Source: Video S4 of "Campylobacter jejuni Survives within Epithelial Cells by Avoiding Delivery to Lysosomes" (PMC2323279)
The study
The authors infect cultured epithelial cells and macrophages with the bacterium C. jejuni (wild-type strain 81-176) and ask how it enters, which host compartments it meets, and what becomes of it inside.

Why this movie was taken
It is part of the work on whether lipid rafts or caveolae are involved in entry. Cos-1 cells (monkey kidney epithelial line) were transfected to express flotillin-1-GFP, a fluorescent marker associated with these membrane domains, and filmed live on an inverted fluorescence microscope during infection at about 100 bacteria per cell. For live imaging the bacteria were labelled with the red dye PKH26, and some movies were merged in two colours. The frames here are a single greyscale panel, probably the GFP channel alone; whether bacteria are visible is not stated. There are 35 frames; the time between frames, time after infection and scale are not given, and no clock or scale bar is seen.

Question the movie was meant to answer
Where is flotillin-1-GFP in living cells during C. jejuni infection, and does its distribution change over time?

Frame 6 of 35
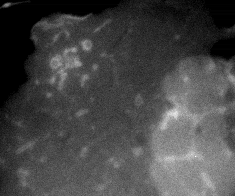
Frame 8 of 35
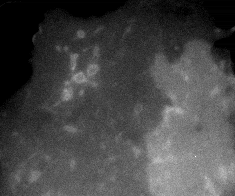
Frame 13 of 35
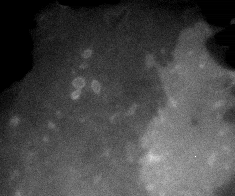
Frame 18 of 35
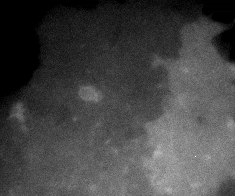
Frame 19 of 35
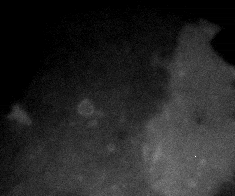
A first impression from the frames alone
The tight bacterial compartment appears to fuse with a roomy, flotillin-coated, bacterium-free vesicle. Seen: a small oval with a bright rim abuts a dimmer ring in frame 13. In frame 14 one wider, brighter ring stands there, and no separate oval remains. From the notes on the companion two-colour movie: the rod is in the oval before this step, then inside the ring, turning as it travels. Established: Salmonella compartments fuse with infection-associated macropinosomes, while Shigella vacuoles are mainly contacted by them (papers cited in the notes). Inference: C. jejuni may enter in a tight compartment and then gain space, membrane and fluid by homotypic fusion of flotillin membranes. The background does not predict this step. It also means that flotillin on the later vacuole need not have been gathered by the bacterium.

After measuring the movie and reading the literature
Bacterium's tight compartment merges with an empty vesicle
Just after entering a host cell, one Campylobacter in a snug membrane pocket appears to merge with a larger empty vesicle beside it and then turns inside the roomier vacuole, a kind of fusion the authors themselves report for this very movie.

When Campylobacter enters a cell, does it stay alone in the pocket it came in with? In the one vacuole that can be followed here, apparently not, and the authors had already said so. Two decisive tests, mixing of a fluid tracer and optical sections, cannot be run on this movie.

S3 is the same sequence with bacteria in red; matching frames correlate at 0.988 in green. In frames 10-13 the bacterium lies along a small flotillin-rimmed oval, its angle hardly changing. A larger ring without a bacterium lies apart until they touch in frame 13. In frame 14 one ring remains with the bacterium inside, turned by about 90 degrees. It keeps changing angle while the ring moves.

I tested simple overlap by pasting the earlier oval over the ring at the bacterium's position. That predicts 1.8 to 16 units of extra green there; the movie shows -1.1 to 2.9, below prediction in 8 of 8 frames and with either channel alignment. Small excesses in frames 15, 16 and 19 go the other way. Fusion stays the best explanation, at about 85%, for this one step.

Touching does not always lead to merging. The ring touched its neighbour in frame 14 and came apart, then appeared to merge with it at frames 17-19: two of three contacts. The last is less secure, because faint patches remain nearby in frame 19.

Two parts of the interpretation need trimming. Added membrane is not demonstrated: signal falls 12% across the step, and by frame 16 the ring is 183 pixels against 176 before. What changes is the bacterium's room, from an oval of 114 pixels. Also, the oval already carried bright flotillin, so fusion cannot be the coat's only source. Whether the empty vesicles are macropinosomes, and whether the bacterium causes the merging, is untested; there is no uninfected control and no independent repeat.

The source paper states that some bacterium-free flotillin vesicles fused with the nascent vacuole, citing Videos S3 and S4. Its figures add fixed colocalisation and a model without a labelled fusion step. Salmonella compartments are reported to fuse with macropinosomes, while Shigella's were not seen to; the primary Salmonella paper could not be opened.

Only one detail goes beyond that sentence: the ring later shrinks from 265 to about 165-170 pixels, which might fit the tight vacuoles seen by electron microscopy. With one vacuole and fading signal it is only a lead.

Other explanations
1. Overlap in projection, the oval above or below the ring (about 6%). For: widefield, no z; small rod-linked GFP excess in frames 15, 16, 19. Against: the simulated overlap exceeds the observation in 8 of 8 frames under two alignments; no oval re-emerges while both travel. The simulation assumes the oval keeps its frame 11-12 brightness apart from general fading and stays in focus.

2. Docking, hemifusion or engulfment without lumen mixing (about 5%). For: close contact in frame 13 and no tracer. Against: an enclosed intact oval should leave the same extra GFP.

3. The oval loses its flotillin or leaves focus and the rod lies next to the ring (about 3%). This would pass the overlap test. Against: the red rod stays sharp and inside the ring outline through many later frames.

4. Splice, scaling or channel-shift artefact (about 1%). Against: smooth background, matched frames, and a shift of under 2 px.

5. Ordinary fusion among ruffle-derived vesicles that needs no bacterium. Compatible with the main reading; cannot be excluded without an uninfected control.

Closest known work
Nearest opened: PMC2323279 (the source). Same event, same movie, stated as fusion. Left as new: only the measurements, and the single grow-then-shrink course after the second contact.

PMC7485983 (opened, passages): says Salmonella-associated macropinosomes can fuse with its early entry compartment, citing Stevenin 2019, and that fusion was not detected for Shigella. Same kind of fusion; other bacteria, other markers.

PMC4868309 (opened, passages): Shigella vacuoles contact macropinosomes without membrane fusion; opposite outcome.

PMC6931108 (Stevenin 2019, growth and shrinkage of the Salmonella vacuole): not in the open collection; known only through its title and PMC7485983.

PMC3557275 (opened, passages): C. jejuni in CD63/Lamp-1 vacuoles in Caco-2 cells at 5 h and later; passages found do not mention vesicle fusion or flotillin.

PMC3880046 and PMC10027602 (opened, passages): C. jejuni entry and vacuole; no flotillin-vesicle fusion in passages found.

PMC3819376 (search result only): C. jejuni in amoebae.

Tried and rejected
Summed rim signal as proof of added membrane: rejected; uneven watershed split at frame 14, sibling signal -32% over frames 13-16, display-scaled files, ring 183 vs 176 px by frame 16. Plain thresholding: touching bodies join, so seeded watershed was used. GFP at rod versus interior: too crude on its own, and slightly positive in frames 14-17; replaced by rotated-position and simulated-overlap tests. Darkening at frame 19 as biology: rejected, the whole cluster area darkens. Another bacterium as a repeat: other red rods appear in S3, but none was seen inside a resolved flotillin ring in the frames viewed. My earlier wording that GFP at the rod simply equals the interior was too strong and is corrected.

